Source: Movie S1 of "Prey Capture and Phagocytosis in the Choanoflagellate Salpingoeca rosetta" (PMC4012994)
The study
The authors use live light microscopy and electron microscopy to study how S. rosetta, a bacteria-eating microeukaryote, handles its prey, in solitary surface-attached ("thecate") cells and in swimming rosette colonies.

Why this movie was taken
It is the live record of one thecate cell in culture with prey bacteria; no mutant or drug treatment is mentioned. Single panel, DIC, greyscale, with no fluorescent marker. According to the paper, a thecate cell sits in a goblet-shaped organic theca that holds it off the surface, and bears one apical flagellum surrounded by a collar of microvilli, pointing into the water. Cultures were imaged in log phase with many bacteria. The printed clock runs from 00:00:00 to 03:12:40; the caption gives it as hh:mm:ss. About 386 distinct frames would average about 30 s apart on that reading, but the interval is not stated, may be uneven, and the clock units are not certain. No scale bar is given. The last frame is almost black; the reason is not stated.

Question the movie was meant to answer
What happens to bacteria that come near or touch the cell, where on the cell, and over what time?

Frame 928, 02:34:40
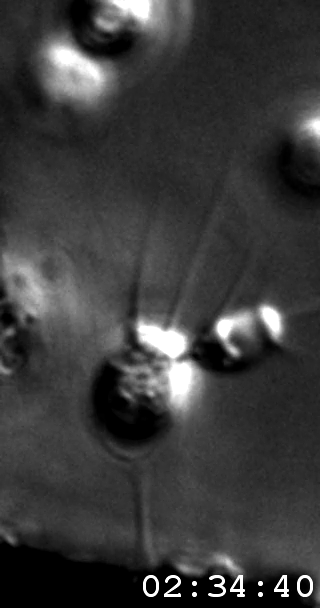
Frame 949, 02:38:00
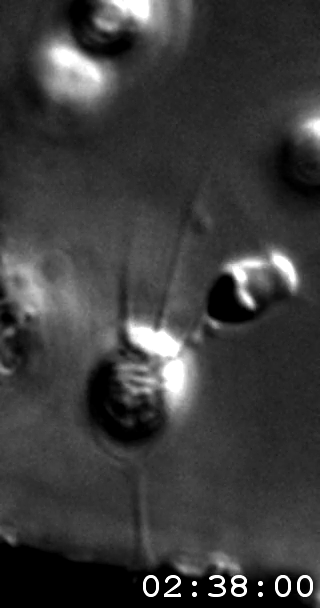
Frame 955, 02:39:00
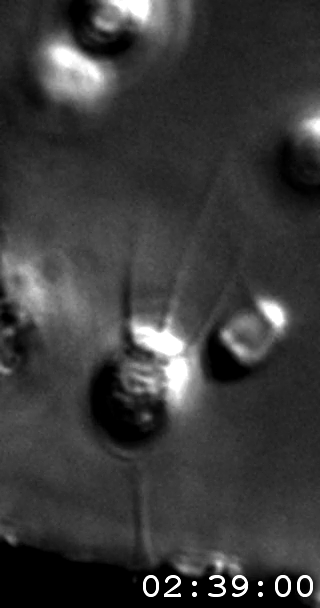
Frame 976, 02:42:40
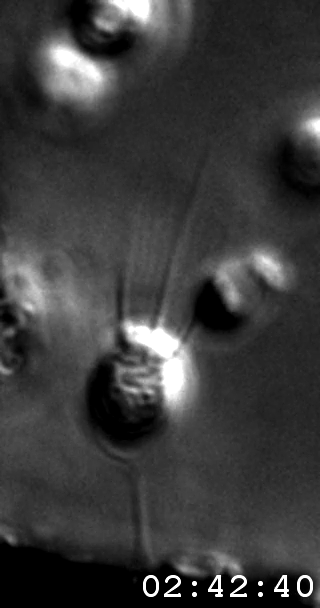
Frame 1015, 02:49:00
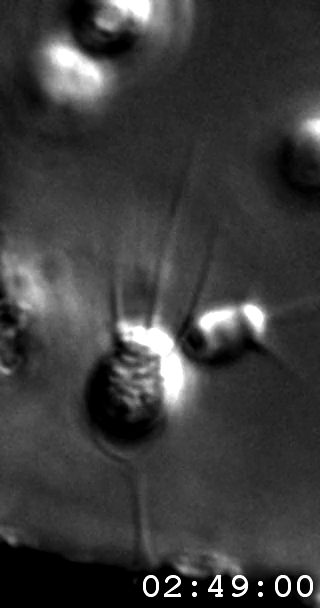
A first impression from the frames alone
Another choanoflagellate repeatedly docks by its basal pole on the feeding cell and leaves intact. Seen: a cell arrives from the water, rests with its tapered pole toward the shoulder and its own flagellum and collar pointing away, swings out and returns many times over roughly 40 clock minutes, then departs. A beaded strand joins it to the shoulder at 949 and 1039. Prey handling probably continues meanwhile. Known: swimming choanoflagellates advance basal pole first, and filopodia take part in settlement. Inference: it may be attempting to settle on a living cell, held by a basal filopodium or a sticky collar-base patch, or making a brief mating-type contact. The background does not mention cell-cell contact.

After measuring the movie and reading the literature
Swimming choanoflagellate repeatedly visits a feeding neighbour
In one film, a second choanoflagellate (probably the same one each time) kept its rear end against or near the shoulder of a stalked, feeding choanoflagellate for about half an hour, hopping away and returning, before leaving; whether it was stuck on or simply pushing against it cannot be told.

What cannot be said comes first. Adhesion is not shown. My first measurement suggested nearly motionless rests, but it included the host's own bright edge. With the host masked, the visitor is within 3 pixels over 20 seconds in only 22 of 85 shoulder-side intervals, median 5 pixels. When it hovers out of focus over the collar the figures are 3 of 12 and 6.4 pixels, so contact and hovering are hardly separated. The proposed tether also weakens: in all three frames where the straight line could be measured, it lies within two pixels of the host's own collar edge in a visitor-free frame.

What is seen is still clear. One visitor-like cell appears at 02:25 on the clock, sits beside the open-water shoulder of one feeding thecate cell for about 31 minutes, moves over the collar and then to the left, and is gone about 41 minutes after arrival. In the readable frames its collar and flagellum point away, so its basal pole faces the host. It left the shoulder for far excursions three times and a cell was back there each time; after a fourth absence a cell appeared on the left instead. That these are one individual is inferred.

Bead-like bodies between pole and shoulder are real at several frames. They may be bacteria, since one sat at this shoulder shortly before the visit.

I favour, at about 40%, a basal-first swimmer pushing against the host and kept nearby by its own propulsion and the host's inflow. Settlement-type reversible adhesion is next at about 30%: basal filopodia and filopodial walking on surfaces are described in a review, and same-site return fits, but the stillness and tether tests both failed to support it. Mating is unlikely, with no fusion in view. Flow, filopodia and identity are untested.

The source paper's text and all six figures, including the supplementary ones, do not mention or show the event. The other two movies show no docking but are poor tests.

What remains new is narrow: one unlabelled episode in which a living feeding cell, rather than glass, received repeated basal-first visits. A useful follow-up would film faster with a membrane or actin label and beads to map flow, and compare living cells with empty thecae.

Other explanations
Reversible adhesion / settlement probing of a living cell, about 30%. For: basal filopodia contact surfaces before settlement (review); jacalin labels wild-type apical and basal poles, a label rather than a proof of stickiness; same-site returns. Against: stillness test does not separate contact from hovering; the straight line is the collar edge; no filopodium resolved; it left.
Bridge of bacteria or debris at the collar skirt, about 15%. For: a bacterium sat on this shoulder at 845-859; beads at the junction. Against: none seen at 861-871 or in far frames.
Several cells in succession, about 10%. For: gaps of 40-200 s, changed look at 1005-1011 and on the left. Against: similar shape and size at each shoulder return.
Mating contact, about 5%. Against: no fusion in view; described pairs fuse.

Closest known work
Nearest: PMC10770216 (opened in passages), a review of filopodial walking and settlement. Same: basal pole meets a surface before settlement. Differs, and all that is left as new: the surface is a living feeding cell, with repeated returns and departure, in one case.
PMC7237790 (opened in passages): mating swarms, not stably adherent, resolving into fusing pairs. Same: temporary cell contact. Differs: induced, many cells, fusion.
PMC6322860 (opened in passages): clumping mutants and basal glycans. Same: cell-cell adhesion. Differs: mutants, lasting clumps.
PMC4012994 (source, opened): settlement on glass, Fig. 3/Movie S3.
PMC4381721 (abstract only): Rosetteless coats and connects basal ends in rosettes.
The primary papers on settlement and mating (Leadbeater 1977, Dayel 2011, Levin & King 2013, Woznica 2017) were not found by search and are known here only through review citations.

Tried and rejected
Sub-pixel rests from unmasked registration: artefact of including the host, withdrawn after masked tracking. Strand as tether: straight part matches the host's collar edge. Duplicate or spliced frames: none. Drift as cause: host shift median 0.32 px, 95% 2.23 px per 20 s, below the larger hops. DIC shading as orientation: replaced by collar/flagellum lines. First blob tracker picked up the host halo; the second misses most of the left-side visit, which was read by eye. First collar-edge fit was inconsistent, dropped. Only every second file frame was available. Flow, adhesion, filopodia and strain identity cannot be tested in unlabelled DIC at this frame rate.

